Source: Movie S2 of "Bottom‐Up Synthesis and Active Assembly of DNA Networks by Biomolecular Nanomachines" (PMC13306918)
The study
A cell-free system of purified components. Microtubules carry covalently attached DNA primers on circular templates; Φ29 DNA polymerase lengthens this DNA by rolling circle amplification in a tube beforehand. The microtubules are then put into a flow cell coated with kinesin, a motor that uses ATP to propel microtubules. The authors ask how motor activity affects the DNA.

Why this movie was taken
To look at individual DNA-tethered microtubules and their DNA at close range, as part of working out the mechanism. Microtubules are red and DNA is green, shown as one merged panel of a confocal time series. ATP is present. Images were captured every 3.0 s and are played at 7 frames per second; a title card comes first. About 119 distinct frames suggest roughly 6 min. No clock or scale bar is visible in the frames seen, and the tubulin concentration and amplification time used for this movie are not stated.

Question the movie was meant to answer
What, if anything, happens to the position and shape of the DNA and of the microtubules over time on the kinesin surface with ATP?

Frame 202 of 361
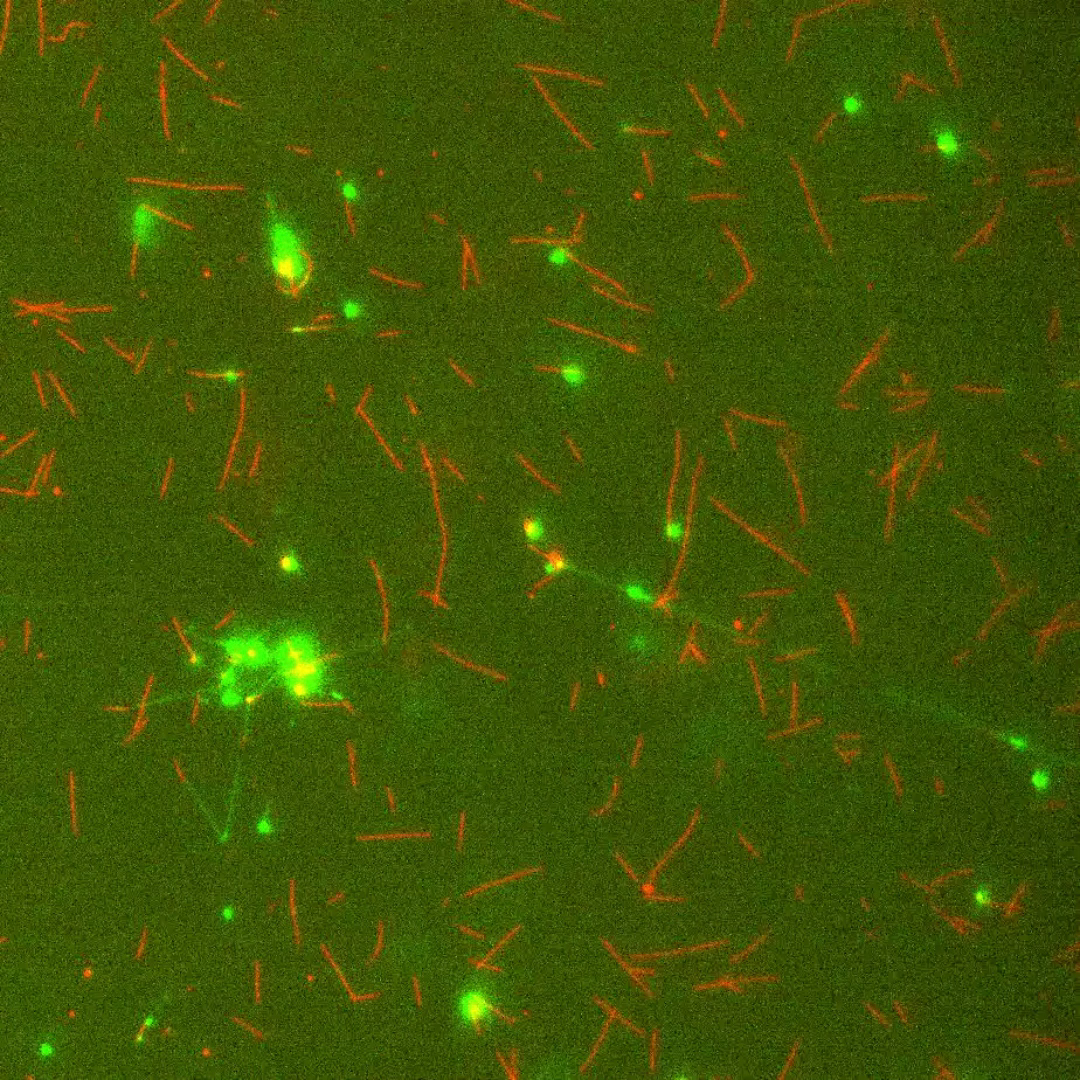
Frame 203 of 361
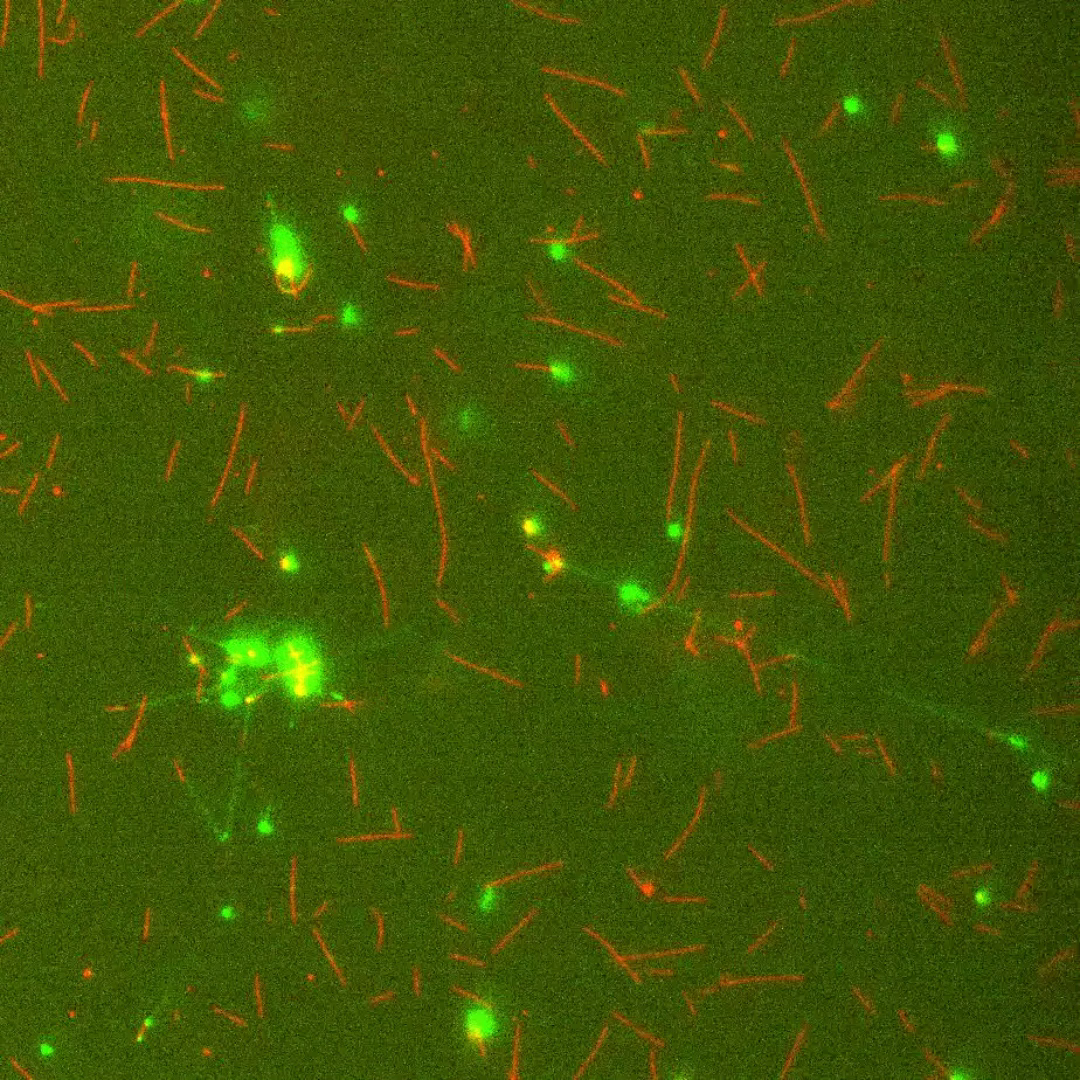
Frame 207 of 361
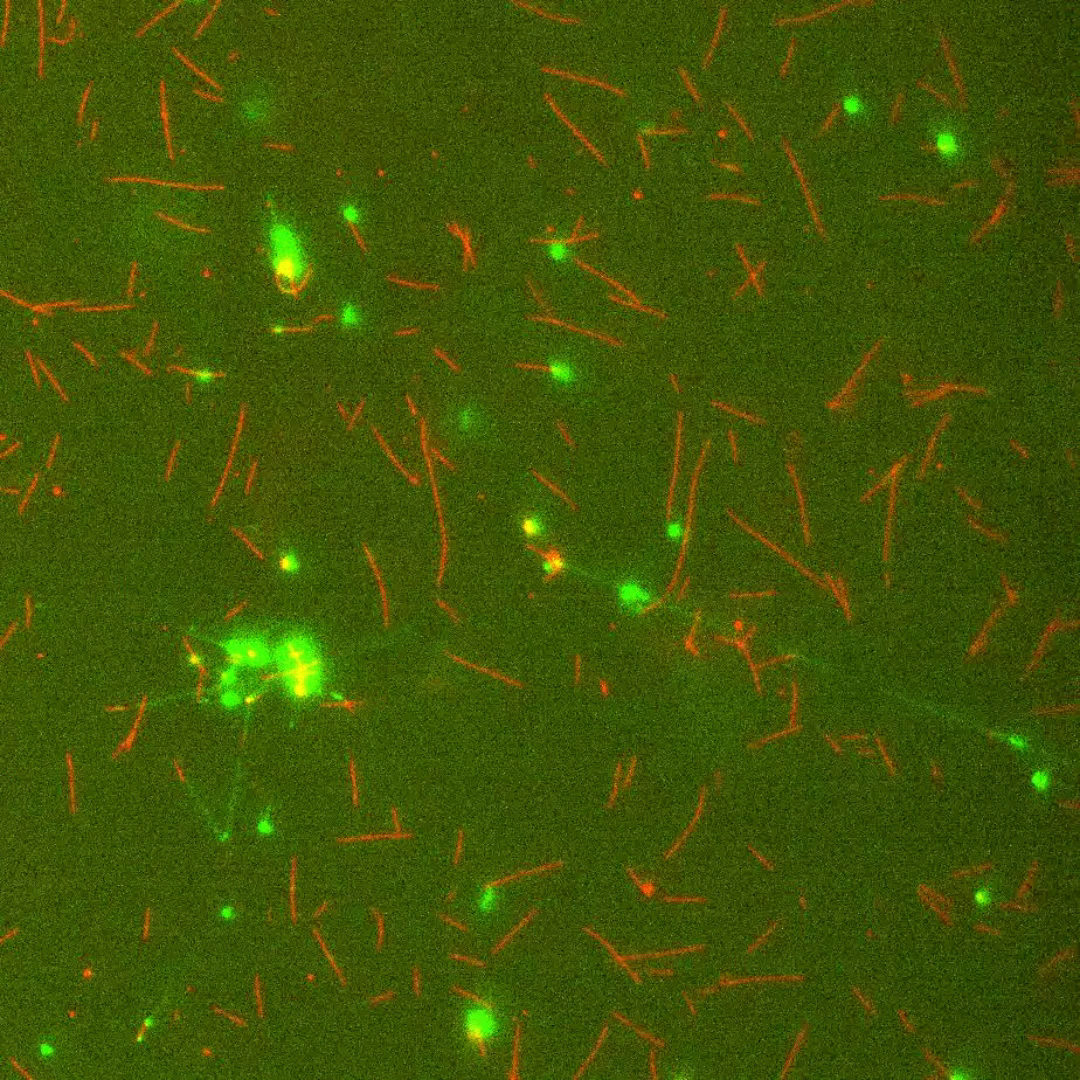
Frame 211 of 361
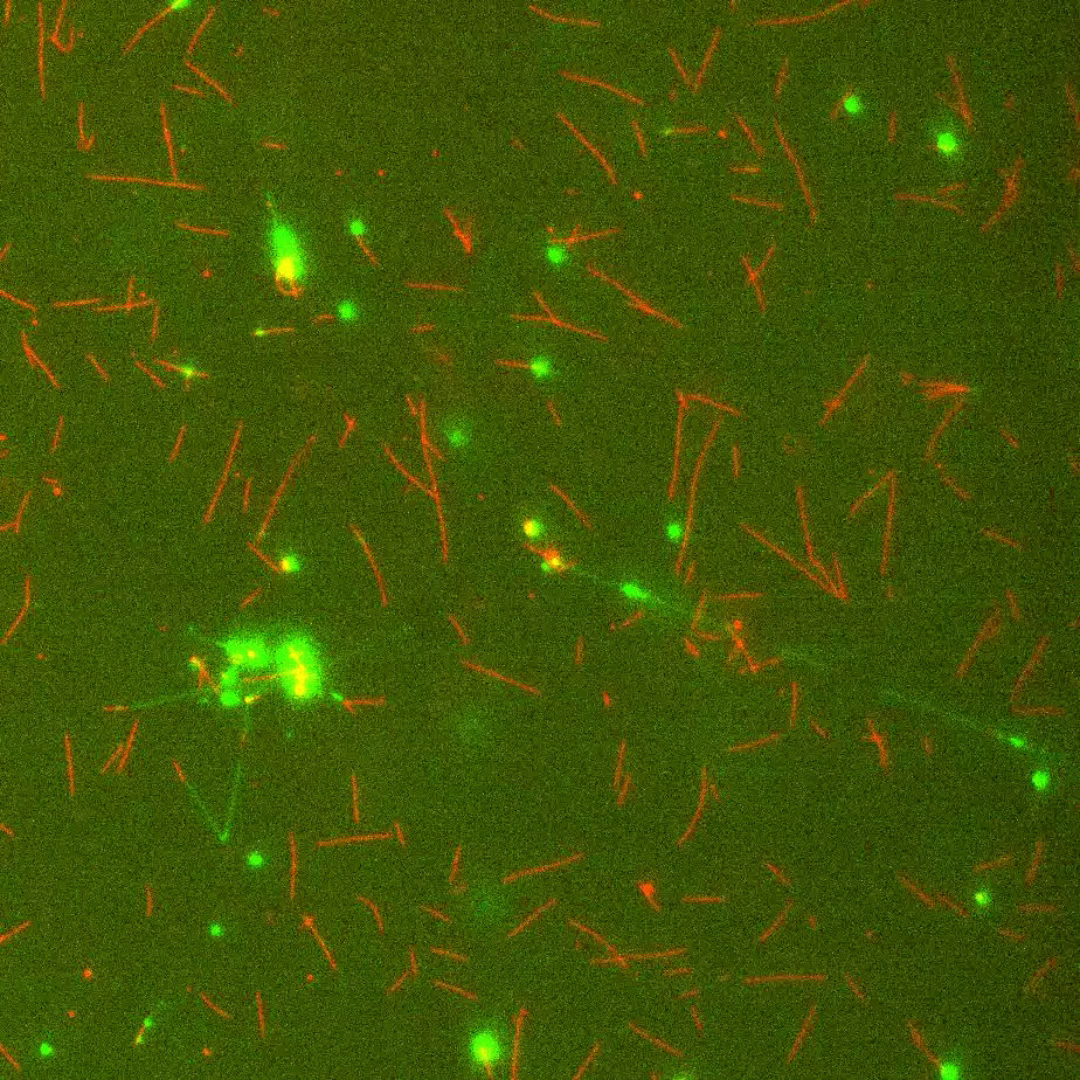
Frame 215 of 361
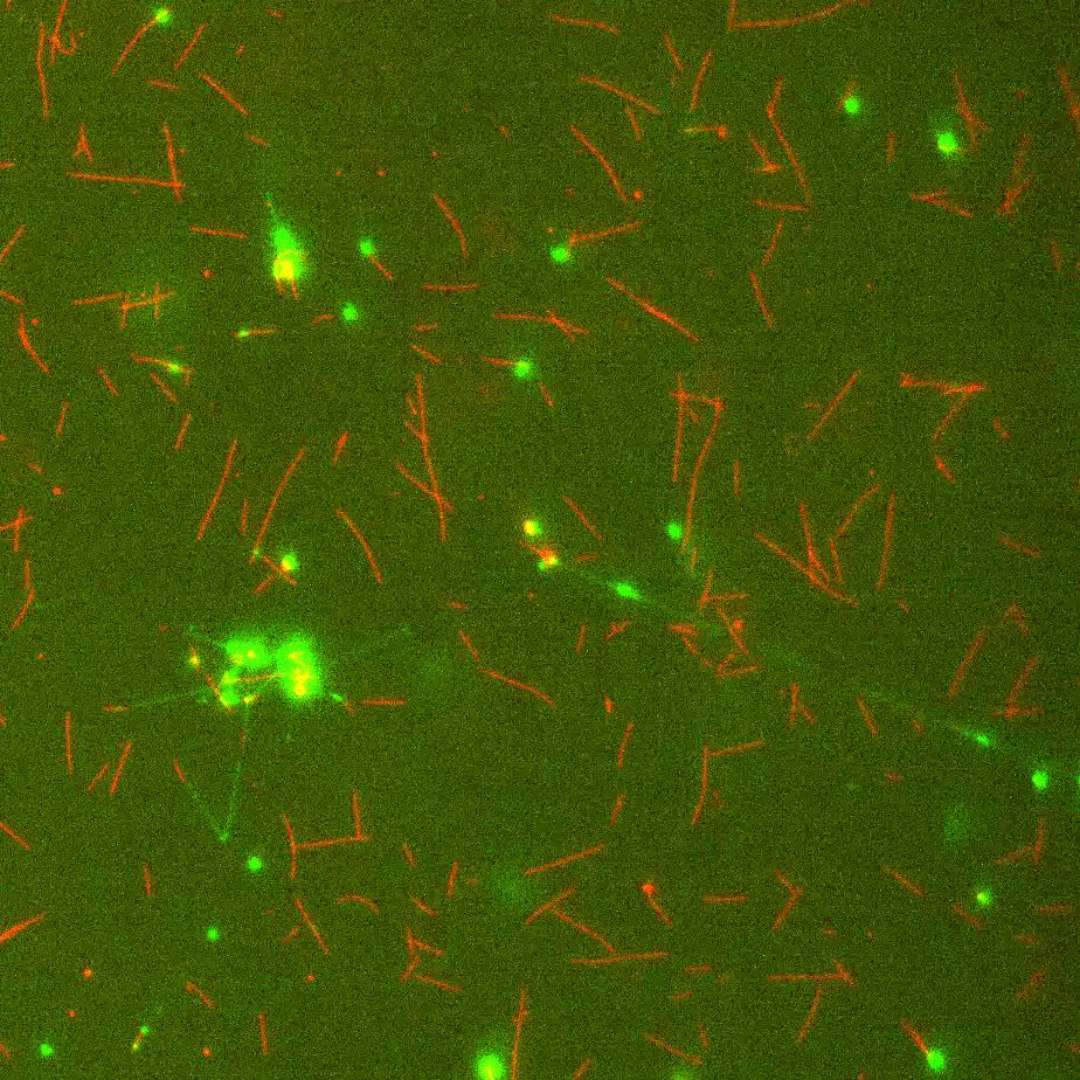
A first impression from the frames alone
The slow carrier does not speed up when the far part of its DNA slips by about 3 µm. Seen: at frame 215 the far globule jumps just over 3 µm toward the carrier. The carrier still creeps only about 0.3 to 0.4 µm per image at frames 215, 219 and 220, has one step of nearly 1 µm at frame 225, then almost stops by frames 233-238. Free microtubules advance 1.5 to 2 µm per image throughout. The segment next to the carrier stays near 8 µm. Established: under a purely elastic load, losing tension should let motors approach free gliding speed until the slack is gone. Inference: DNA tension from the far anchor may not be the main brake. The middle globule or the carrier's own DNA may stick locally, or the carrier's filaments may oppose one another. This qualifies the simple picture of a motor stretching DNA against a distant anchor.

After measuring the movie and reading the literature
Carrier gained some speed after DNA slipped
In the one slip seen, a microtubule pulling a long DNA thread went from about 0.2 to 0.4 µm per image for roughly 15 s, still far below free speed, so the claim that it did not speed up does not hold, although the cause of each slow spell is untested.

A microtubule with a DNA clump at its rear creeps up and left, drawing out a thread over 45 µm long that carries a middle and a far globule. The first reader saw the far globule slip, saw the carrier keep creeping, and suggested that distant tension is not the main brake. This is one carrier and one slip. Neither other movie opened gave a second, and the deciding tests, cutting the thread or measuring force, cannot be done here.

The slip is real: 3.18 µm in one 3 s interval, first visible at frame 212, with fixed spots steady. The reader's step sizes are right, and free microtubules make 1.69 µm per image. What was missing is the deceleration beforehand, from 0.77 to 0.2 µm per image. After the slip the mean rose from 0.22 (three images) to 0.44 (five), then fell to 0.12. This contrast is the largest of 34 positions in the movie, but the second largest, at image 21, has no slip. Against all six earlier steps the gain is small and not significant, and without the one fast step the mean is 0.35. So 'does not speed up' fails, but the speed-up is modest and never reaches half of free speed.

Thread length tells a similar, imperfect story. The slip shortened the middle-far part from 38.1 to 35.8 µm, and the carrier nearly stopped when it was again about 38 µm. The segment beside the carrier shortened by about 0.3 µm and the middle globule recoiled. The slip was therefore felt past the middle globule, which is not a firm local anchor.

One result cuts against tension as the whole answer. That near-stop happened within 2.1 µm of a fixed DNA spot. Near the spot, speed shows no fall with length and goes with distance from it; away from the spot, speed falls strongly with length (-0.93, 18 steps) and not with distance. Tension seems the main brake away from the spot, while contact may have helped stop the carrier beside it. The late fastest step and the later near-stop 2 µm longer remain unexplained.

The source paper already says that motor force and DNA elasticity balance at full extension and that microtubules resume when a fibre breaks, shown in Fig. 5B. The slip and speeds were not found in its text, supplement or the figures viewed. The proposed exception to its picture is not supported by this event, and the mechanism stays inferred.

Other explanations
1. Contact with the fixed DNA spot at (532, 529). For: the carrier is 1.8-2.1 µm away in images 10-21, when it nearly stops, and near the spot speed goes with distance, not length. The return to 38 µm may then be coincidence. Against as the general brake: slowing before the slip occurs 3.5-3.8 µm away, the last near-stop at 3.2-3.5 µm. As main cause of the middle stop 0.35; as main brake overall 0.15.
2. Middle globule stuck locally. Against: it moves with the carrier, recoils at the slip, and the near segment shortens. 0.05.
3. The carrier's own DNA clump as load. Three DNA spots without a visible thread move at median 1.45-1.70 µm per image, so carrying DNA need not slow a microtubule; their attachment was not checked one by one. Sticking of this carrier's clump to the surface is not excluded. 0.08.
4. Opposing filaments in the carrier. One leading filament is seen; others pass or briefly touch. Could give a constant drag and the ceiling under 50% of free speed; untested. 0.1.
5. Drift or repeated frames. Fixed spots steady, duplicates collapsed. Under 0.02.

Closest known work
Nearest opened: PMC13306918 (the source): same system and same idea, balance at maximal extension and motion resumed on a break. It lacks the partial slip and any speed or length measurement; what is left as new is one measured partial slip, not a new mechanism. PMC6904222 (opened in part): multi-kinesin force-gliding with DNA linkers as springs; driving kinesins slow under opposing load and motors on one microtubule resist each other, but the DNA holds the motors rather than tethering the microtubule. Seen only as search results: PMC13384492 (kinesin DNA tensiometer) and PMC13016605 (KIF1A nanospring). Refs 40-43 on DNA-bridged microtubules were not found by my searches.

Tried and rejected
First tracker crashed on a fixed spot and was replaced. Middle globule re-measured under five settings. Pooled speed-length correlation was split by distance from the fixed spot: it held away from the spot and vanished near it, so the earlier claim that the same-length near-stop shows tension was weakened. Comparing with all six pre-slip steps gave no clear gain (p = 0.32). Automatic search of S5 for thread loss and slow-to-fast rods gave no usable break; a thread vanishing between images 11 and 12 was not used because its carrier was not clearly stalled. S3 shows two microtubules drawing out a thread, no slip found by eye. Other jumps in the main movie may be link errors and were not followed. One blob track (238,734) locked onto a static spot and was discarded.

